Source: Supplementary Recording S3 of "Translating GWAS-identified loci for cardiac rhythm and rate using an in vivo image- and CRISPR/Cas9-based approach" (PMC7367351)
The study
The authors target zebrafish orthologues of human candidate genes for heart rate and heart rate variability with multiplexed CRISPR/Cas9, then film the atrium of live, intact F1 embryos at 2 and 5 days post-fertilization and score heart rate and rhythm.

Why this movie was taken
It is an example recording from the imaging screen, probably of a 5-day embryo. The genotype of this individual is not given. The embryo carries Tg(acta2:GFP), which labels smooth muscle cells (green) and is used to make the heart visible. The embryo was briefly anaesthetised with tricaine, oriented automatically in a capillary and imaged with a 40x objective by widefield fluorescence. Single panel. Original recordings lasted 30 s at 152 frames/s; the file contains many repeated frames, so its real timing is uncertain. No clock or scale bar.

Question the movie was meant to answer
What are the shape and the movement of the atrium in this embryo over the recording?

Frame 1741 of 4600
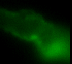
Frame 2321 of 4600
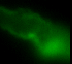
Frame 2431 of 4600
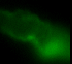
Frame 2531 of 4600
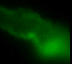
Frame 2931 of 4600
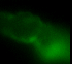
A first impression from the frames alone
The slow venous tilt seems to keep its own steady clock, not locked to the heartbeat. The notes count about seven tilts per 580 frames, a period near 83 frames against 51 for the beat. Stills showing the tilted shape (both venous walls toward the focus-bearing side, small venous-wall patch or oblique focus) include 2431, 2755, 2931, 3421, 3673 and 4591. Less clear examples are 1181 and 2099. Their separations fall near whole multiples of 83 frames, and 2431 to 4591 is about 26 periods. Notes 1-4 called the tilt less regular than the beat, but this spacing suggests that part of the irregularity comes from overlap with beats. A steady second oscillator is hard to explain by settling or occasional breathing. It could be jaw, gill or fin movement, a vein or neighbouring tissue, an independent cardiac pacemaker, or vibration in the capillary system. I picked the stills by eye and sampling is coarse, so the regularity is an inference.

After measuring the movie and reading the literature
One fish heart rocks to a second rhythm
In one zebrafish shown as an example of a tube-like or weakly contracting atrium, the heart is rocked about 110 times a minute by a second rhythm, perhaps breathing movement although its source lies outside the picture, and the rocking tends to fall at one part of the heartbeat.

The tests that would name the cause could not be run: a wider view with jaw, gills and fins, a second 5-day embryo, an empty capillary, and the full frame rate. What follows concerns one embryo sampled at every eighth frame.

The first reader saw the heart's walls tilt on a schedule of their own. That is confirmed. Spectra show a beat at 51.3 frames and a separate line at 83.3 with two harmonics; the ratio, 1.623, is not harmonic. A brief tilt occurs in 54 of 55 expected cycles, and five of six clearly tilted stills lie within three frames of one. The tilt moves the wall more than the beat does at seven of eight sites, although over all pixels the beat is larger. The clock is not perfectly steady: 84.0 frames early, 83.3 late.

The motion is mostly a swing. Both walls move the same way in one phase, and shift plus rotation explains 95% of the change. It is not exactly rigid, because atrial width also varies with the tilt, less than with the beat. The out-of-focus chamber's brightness follows the beat and hardly the tilt, which argues against a dissociated second chamber, but its identity is uncertain. An instrument line, consistent with aliased mains flicker, appears in three of three movies and is far more phase-stable than the tilt. The tilt was not detected in the two other movies, which is weak evidence: a 1-px injected pulse was barely detected in one, and both fish are probably 2 days old.

The best reading is body movement, most likely jaw and gill pumping. The rate, about 110/min, lies between resting and hypoxic ventilation of older anaesthetised larvae. Against this, breathing at 5 days is described as rare and irregular. The cause remains inferred.

The reader's second claim, no lock to the heartbeat, is partly right. Strict 3:5 locking is not above time-shifted controls. Yet 26 of 55 tilts fall in two of eight beat-phase bins, and beat phase accounts for over half of the tilt's timing scatter at seven of seven wall sites. Simulated independent clocks did not reproduce this. Beats showed no response to tilts, but that test's sensitivity was not checked, and focus effects were not simulated.

The paper presents this heart as tube-like or 'vibrating rather than contracting'. The figures and passages I read mention no second rhythm. In this recording, part of the apparent vibration may be motion imposed on the heart.

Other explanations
1. Second cardiac rhythm, such as atrioventricular dissociation or a venous pacemaker (about 18%). For: preferred beat phase, width change at the tilt rhythm in 5 of 5 columns, abnormal slow heart. Against: mostly rigid swing, no travelling phase, and the other visible chamber's brightness follows the beat about 30:1. That chamber's identity is uncertain, and its vertical centroid does move with the tilt (0.062 px, beat 0.136).
2. Pectoral fin or trunk movement (about 15%, within the 65%). For: early fin movements accompany ventilation. Against: larval fin beats are near 30 Hz, though bouts could recur slowly.
3. Pump, stage or capillary vibration (about 10%). For: near-rigid motion. Against: phase wanders about 4 frames SD against 0.1 for the mains-like line and timing depends on the heart. Its non-detection in 2 of 2 other movies is weak evidence; no empty-capillary control exists.
4. Alias of a faster motion, or other (about 7%). Not removable with every 8th frame. The first reader's same period, from stills at other frame numbers, argues against it.
5. Beat harmonic or repeated frames: rejected.
6. The beat-phase preference as an image artefact: additive superposition is rejected by simulation; non-additive focus effects were not simulated.

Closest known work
Nearest: PMC4839714 (opened, passages): lightly anaesthetised 14-16 dpf zebrafish ventilate at 94/min, 145/min after hypoxia. Same rate range; older fish, no heart motion measured.
PMC9923008 (opened, passages): review of larval fish breathing; hypoxic response from 3 dpf, irregular to about 8 dpf, synchronous with fins. Same candidate behaviour; differs in the continuous regularity here.
PMC4097112 (opened, passages): larval pectoral fins near 30 Hz.
PMC5944013 (opened, passages): automatic heart rate from larval videos with filters for shifting background; no second rhythm in the passages read.
PMC11413934 (opened, passages): larval heart under hypoxia; only cites ventilation work.
PMC8996001 (opened, passages): tricaine dose. PMC7367351: source paper (opened, passages).
PMC5701079 (abstract only): ventilatory component in toad heart-rate variability.
Left as new: a measured second rhythm moving the heart in this recording and its preference for one beat phase, in one embryo.

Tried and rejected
Beat harmonic or alias of the beat: rejected. Mains flicker as the source: its map is brightness rather than displacement and it occurs in 3 of 3 movies; its period is close to one quarter of the tilt's (0.047992 against four times 0.012006 = 0.048026), a near coincidence I cannot explain. Strict 3:5 locking: not above time-shifted controls. Beat timing perturbed by tilt: none detected, sensitivity unchecked. Purely rigid motion: not exact, since width changes too. Intermediate frames to exclude aliasing: unavailable.

